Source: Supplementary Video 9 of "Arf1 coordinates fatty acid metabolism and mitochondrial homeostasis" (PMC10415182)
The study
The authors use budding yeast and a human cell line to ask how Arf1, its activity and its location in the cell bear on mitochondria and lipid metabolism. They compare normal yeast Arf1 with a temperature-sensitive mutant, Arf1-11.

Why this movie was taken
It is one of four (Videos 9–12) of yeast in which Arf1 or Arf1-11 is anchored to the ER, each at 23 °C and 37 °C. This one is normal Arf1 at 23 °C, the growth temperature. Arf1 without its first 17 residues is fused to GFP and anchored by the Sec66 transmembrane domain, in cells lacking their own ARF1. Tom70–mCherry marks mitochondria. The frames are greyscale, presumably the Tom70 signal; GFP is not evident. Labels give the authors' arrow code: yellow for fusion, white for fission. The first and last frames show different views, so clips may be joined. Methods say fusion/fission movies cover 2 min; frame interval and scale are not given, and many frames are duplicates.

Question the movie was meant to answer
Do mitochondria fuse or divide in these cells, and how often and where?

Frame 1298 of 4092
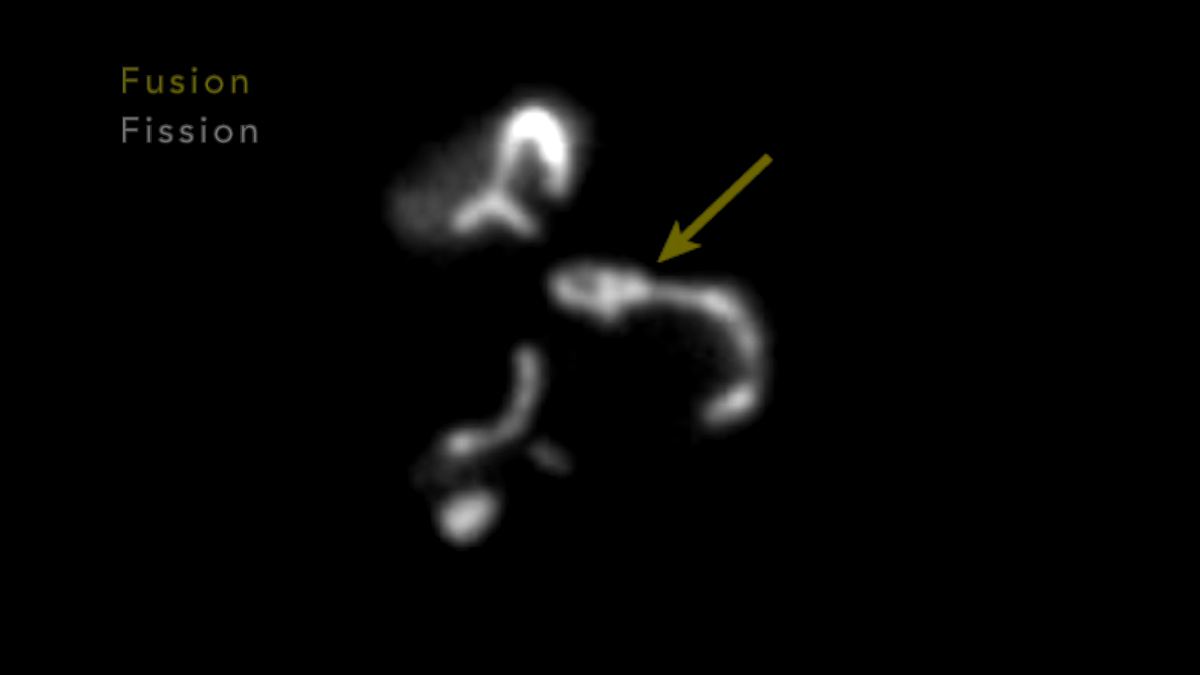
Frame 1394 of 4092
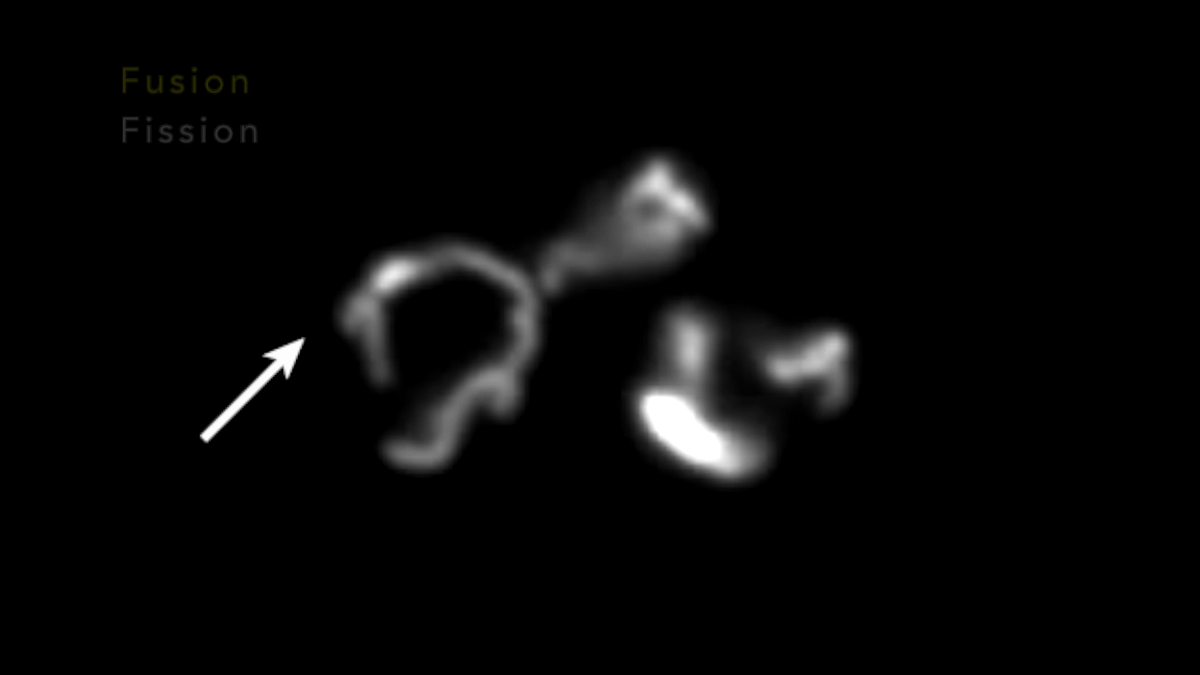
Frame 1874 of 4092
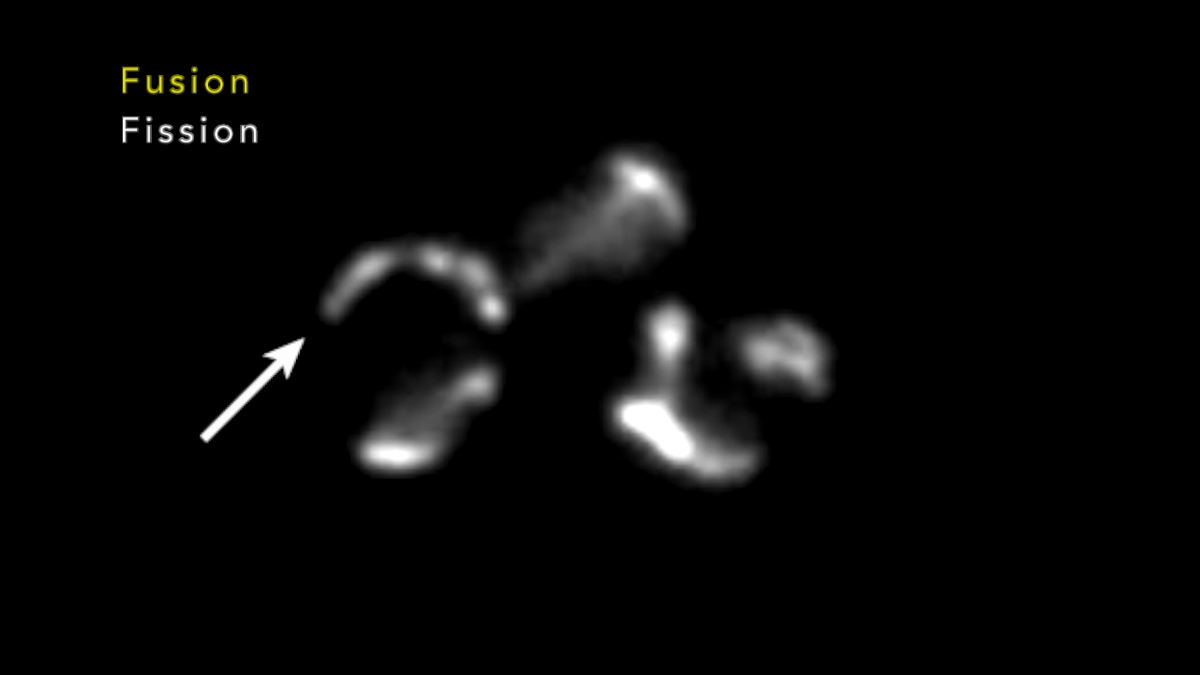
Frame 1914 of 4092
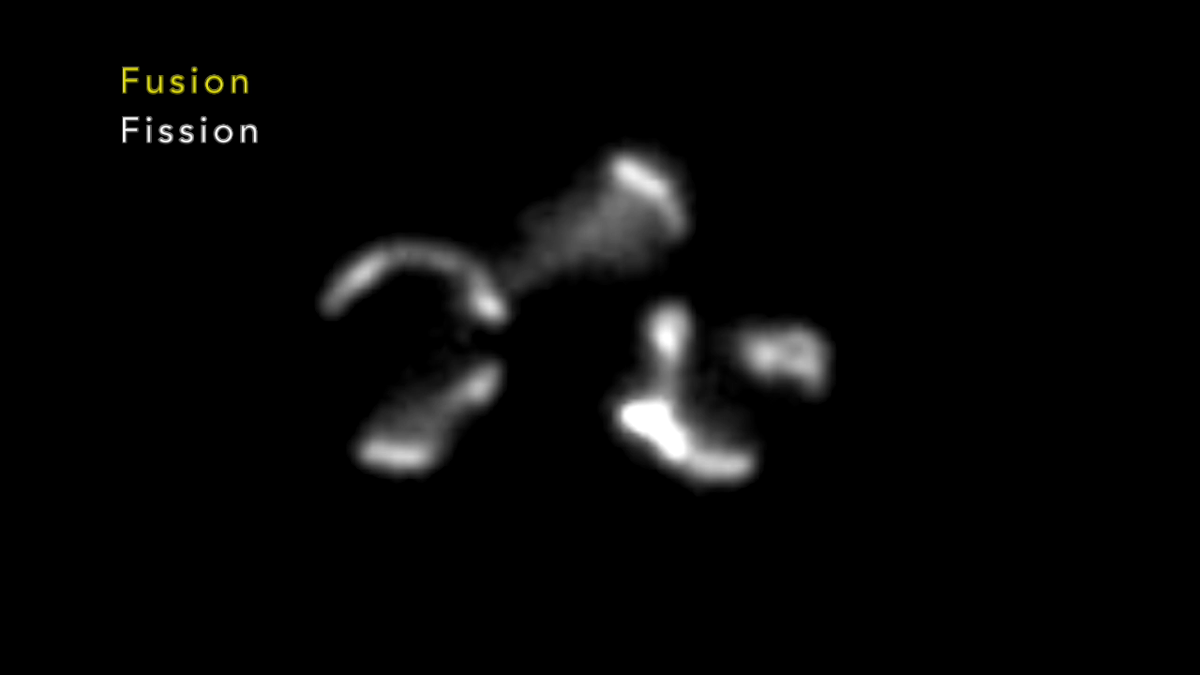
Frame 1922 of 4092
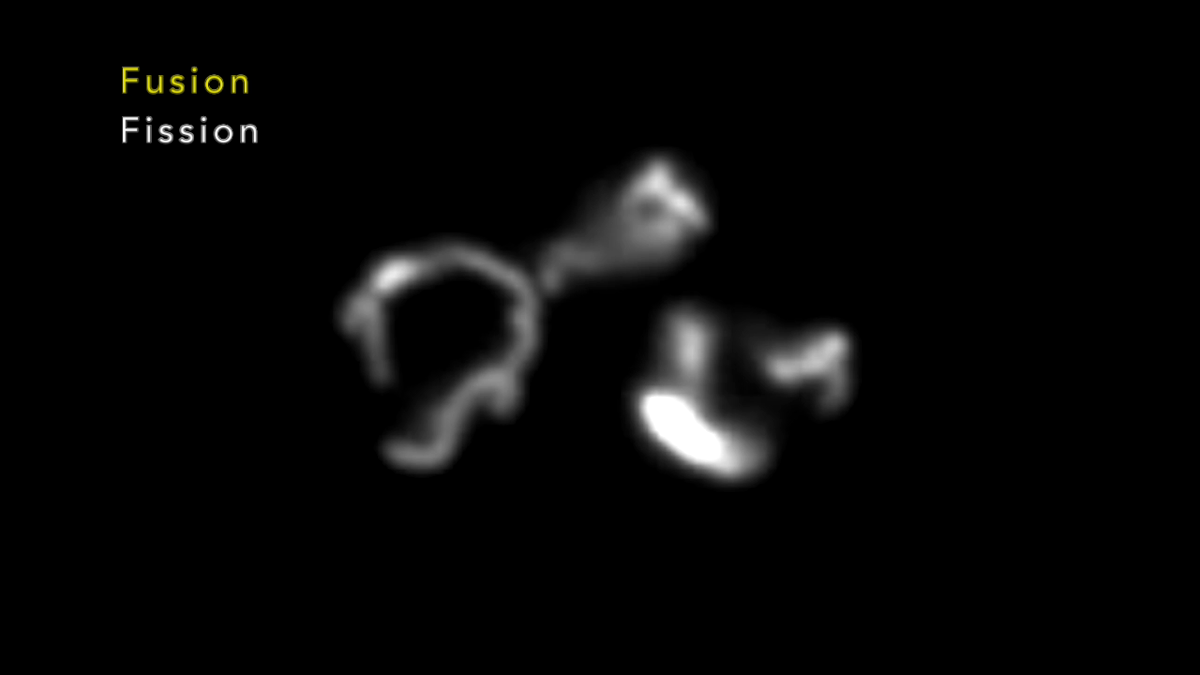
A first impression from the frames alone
An unmarked break forms next to a former side stub, after the stub becomes a bright bulb. Seen: a stub projects from the ring at 1394–1473. By 1691 a bright knob sits at that place. The tubule just above it is dim at 2236 (replay). By 1800 and 2345 the ends are apart, the bulb caps the lower end, and the gap stays open at 1909. Inference: a collapsing branch or local accumulation of membrane may mark, or create, a fission site. This would be a second division of the same mitochondrion that the authors did not mark. The blurring lower group means a tubule tilting out of focus remains possible.

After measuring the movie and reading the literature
A second, unmarked mitochondrial break beside a bright knob
In one yeast cell a ring-shaped mitochondrion opens where the authors marked it and soon afterwards appears to break on the opposite side, beside a bright knob at a former side branch; out-of-focus tilt is not excluded, and nothing shows that the branch or knob caused the break.

The decisive tests could not be run: there are no z-planes to show whether the tubule is truly cut, and no Dnm1, ER or DNA marker to show why. What follows is one event in one cell.

The mitochondrion in clip 2 begins as a partly closed ring with a short stub at the lower right. It divides on the left, as marked: the minimum there falls from 59 at 1583 to zero at 1639. Roughly 10-14 captured images later the opposite limb opens. Continuous since the start, it falls through 51, 30, 17 and 11 between 1702 and 1730, and the gap reaches about 45 pixels and stays open. No arrow marks it. The first reader's observation is therefore sound.

A true cut is the more likely reading, at about 65%. The notch starts narrow beside the knob, has sharp ends, and behaves like the marked fission measured the same way. Evidence against must be weighed: haze of 9-33 grey persists inside the gap, the upper limb dimmed and the limb lost signal before and during the break, and the lower arc is blurring. The steady edge sharpness of a neighbouring, partly saturated cell argues against a whole-field focus jump but says nothing about local tilt.

The causal idea is weak. The stub does give way to a knob peaking at 200-220, but its base was already 178-180 with the stub extended, and the knob had faded to 162 just before the break. In other movies 0 of 4 marked fissions examined closely followed a collapsing stub. Across 7 marked fissions seen closely, including three in this file, 4 lay beside a bright knob or segment and 3 did not. This was scored by eye on selected clips. Clip 1 here does show a hooked stub at its break, but the end rounds up after the separation, not before. The Video 10 case touches again later, so is itself uncertain.

The paper plots fissions per cell from these movies (Fig. 4i) and, in the passages and figures opened, says nothing of branch remnants. Murley et al. found ERMES foci at 54-60% of yeast divisions, and nucleoids beside division sites; a focal site needs no new explanation, though no such marker was imaged here. Loss of contact with the bud mitochondrion coincides with the break, but an earlier fall in the same signal had no break.

Verdict: a real gap, probably an ordinary unmarked fission; the stub's role is untested and not supported by the other movies.

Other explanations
1. Tubule tilted out of plane, no fission (about 28%). For: lower arc blurs, haze in the gap, limb dims beforehand, limb signal falls. Against: abrupt narrow notch, sharp ends, gap minimum to 0.
2. Two overlapping tubules that slid apart (about 7%). For: junctions can be crossings. Against: smooth limb for about 36 captured images.
3. Stub collapse or the knob makes the fission site (under 10%, within true fission). For: order of events, n=1. Against: bright spot predates stub loss; knob fell from 220 to 162 just before the break; 0 of 4 fissions in other movies show the sequence; 3 of 7 marked fissions have no knob.
4. Nucleoid or ER contact sets the site. For: known yeast biology. Untested here: no marker.
5. Tension from the bud mitochondrion. For: contact with the ring's upper right at about 1625-1681 is gone by 1702, when the notch appears. Against: the same box was also high at 1401 (93) and fell to about 28 by 1527 without a break, and it is a fixed box affected by movement.
6. Splice, whole-field focus jump or bleaching as sole cause: unlikely. Clip continuous; control cell's signal is flat across the break, though it fell from 161 to about 110 earlier.

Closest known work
PMC3654481 (Murley 2013, opened at passages), the nearest: 54-60% of yeast division events carry ERMES foci, against about 10% expected at random; foci go to one of the two tips; division sites lie next to nucleoids; tips resolve within 15-60 s. Same: yeast fission beside a focal structure kept at one tip. Differs: ERMES or DNA foci, not a bright Tom70 knob at a former stub. Left as new: only the stub > knob > break order, n=1.
PMC12215465 (opened at passages): 0.28 fissions per cell in 3 min, Dnm1 with Mmm1 at most sites; no stub sequence in the passages read.
PMC10184899 (MitoTNT, opened at passages): network tracking method; no result on former branches in passages read.
PMC10998583 (abstract only): tension-driven fission of thin mammalian tails; no branch collapse in the abstract.
PMC10703421 (abstract only): biased fission placement in yeast with protein aggregates.

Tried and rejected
Splice or repeats: clip continuous to 1912, duplicates only, replay from 1919. Knob saturation: peak 220, not clipped. Fixed stub box: dominated by limb movement, not used. Fixed-angle cross-section: underestimates the upper limb once it moves. Left gap width: includes background, minima only used. Inner-box haze: includes limb before the break, used only afterwards. Control cell as focus check: kept but weak, because saturated and in another cell. Video 7 close-up missed the marked site and is not counted. Knob-break statistics: not possible in author-selected clips. Corrected from my first draft: clip 1 of this file does show a hooked stub at the break, signal conservation is only approximate, and the early fall of the control signal is now reported.

